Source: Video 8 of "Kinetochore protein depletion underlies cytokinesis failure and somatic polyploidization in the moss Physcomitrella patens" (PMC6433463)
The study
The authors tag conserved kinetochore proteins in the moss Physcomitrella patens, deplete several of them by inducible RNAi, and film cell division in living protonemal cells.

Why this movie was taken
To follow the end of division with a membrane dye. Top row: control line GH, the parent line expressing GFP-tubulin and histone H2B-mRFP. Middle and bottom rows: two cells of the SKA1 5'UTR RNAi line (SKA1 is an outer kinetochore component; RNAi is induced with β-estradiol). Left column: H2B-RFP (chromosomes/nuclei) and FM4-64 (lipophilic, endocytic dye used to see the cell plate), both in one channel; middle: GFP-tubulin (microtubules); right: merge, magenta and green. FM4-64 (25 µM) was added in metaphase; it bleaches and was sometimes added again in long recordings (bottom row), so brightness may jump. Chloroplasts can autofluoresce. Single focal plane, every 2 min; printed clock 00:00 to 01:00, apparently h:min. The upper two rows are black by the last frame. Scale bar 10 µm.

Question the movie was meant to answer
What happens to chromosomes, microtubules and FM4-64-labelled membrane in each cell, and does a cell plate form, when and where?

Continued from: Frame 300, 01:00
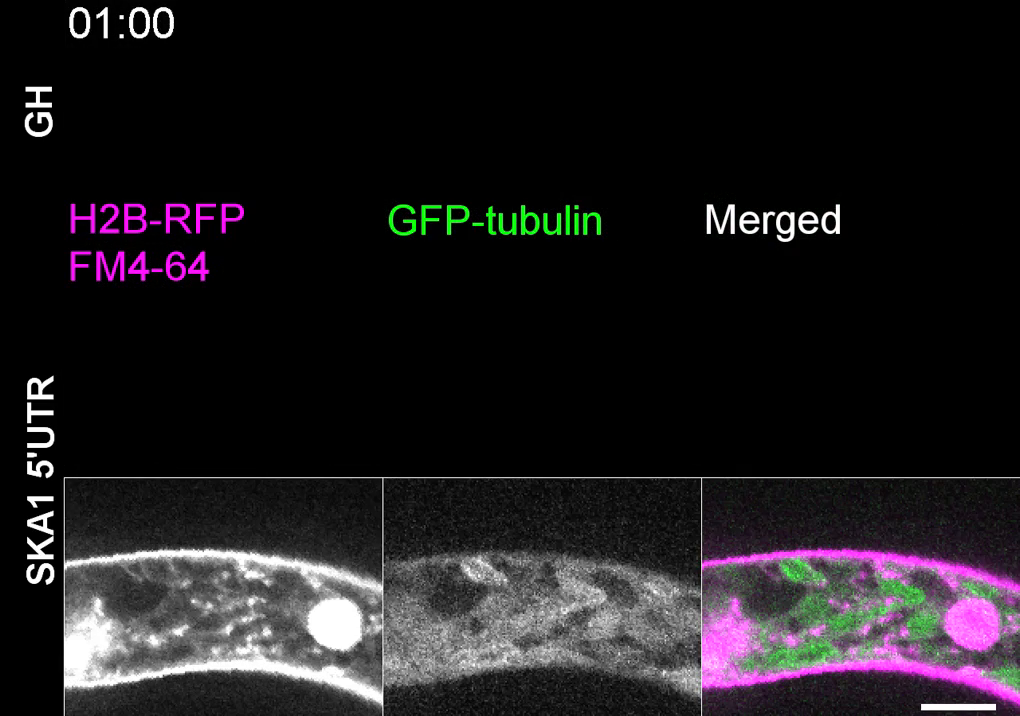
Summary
In these moss cells, kinetochores attach chromosomes to spindle microtubules; after anaphase, a phragmoplast guides membrane to the midzone to build a cell plate. The control and first SKA1 RNAi cell start to part their chromatids at 00:02 and show FM4-64 plates by 00:06 and 00:04. The first RNAi cell has lagging chromatin at 00:02–00:04 that soon leaves view. Both plates are still short of the walls at 00:16; the RNAi plate reaches both at 00:20–00:22 and the control plate at 00:20–00:24. The control phragmoplast clears centrally only around 00:32 and its last wall remnant fades by 00:56.

The second RNAi cell scatters chromatin from a persistent spindle, probably through weak attachment and checkpoint delay, and enters disordered anaphase at 00:22–00:24, with chromatin left between the poles until 00:30. Unequal chromatin masses re-form nuclei from about 00:38. A compact, probably phragmoplast-like tubulin array loosens by 00:40 and disperses without a visible plate. FM4-64 puncta accumulate from 00:44, probably by endocytosis, and the cell remains undivided at 01:00.

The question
The movie clearly shows the three outcomes, but only partly explains them. Plates form between separating nuclei in the control and first RNAi cell, expand outward (00:16), meet the walls (00:20–00:24) and persist as complete partitions (00:40). The second RNAi cell missegregates chromatin (00:16–00:32), assembles interzonal microtubules, and ends without a plate (00:40, 00:50, 01:00). Dim dye is a weak explanation before 00:40, because in the other two cells the plate outshone the plasma membrane about two- to threefold by 00:08; afterward the plasma membrane and internal puncta label well and no partition appears. One focal plane could still miss a partial plate. In companion recordings from the same study, chromosomes lagging for 6 minutes or more accompany failure in both CENP-A and SKA1 RNAi, while 4 minutes or less is tolerated. These cells fit that pattern, which favours persistent midzone chromatin or missegregation over a SKA1-specific role in cytokinesis, but it remains a correlation and delayed mitosis is not separated from it.

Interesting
1. The failed cell's tubulin array shows no clear midline gap at 00:40, and a SKA1 RNAi cell that fails cytokinesis in a companion recording has a similar compact array that loosens late. Its microtubules may lack the organized antiparallel overlap that directs vesicles. Confidence is low to moderate because resolution is limited. Imaging tagged MAP65 with plate-vesicle markers in SKA1- and CENP-A-depleted cells would test this.

2. The initially small chromatin mass becomes a large, round nucleus, from about 14 µm² at 00:40 to 32 µm² at 00:46 and 41 µm² at 00:56. Nuclear size may depend on available cytoplasm or import as well as DNA content. Confidence is low, since focus could contribute. Z-stacks combining DNA quantification, nuclear volume and an import reporter would test this.

3. The control plate bends at 00:16 and partly straightens as its ends attach by 00:24, keeping a slight bend to the end, while tubulin lingers at the walls, longer at one side. Attachment and polysaccharide deposition may tension or stiffen the plate; in this moss, callose staining rises only on fully expanded plates (PMC7987345), so attachment is the earlier candidate. The partial straightening is clear; the mechanism is speculative. Callose or cellulose staining, inhibitors of their synthesis, and laser cuts at the plate edge could test it.

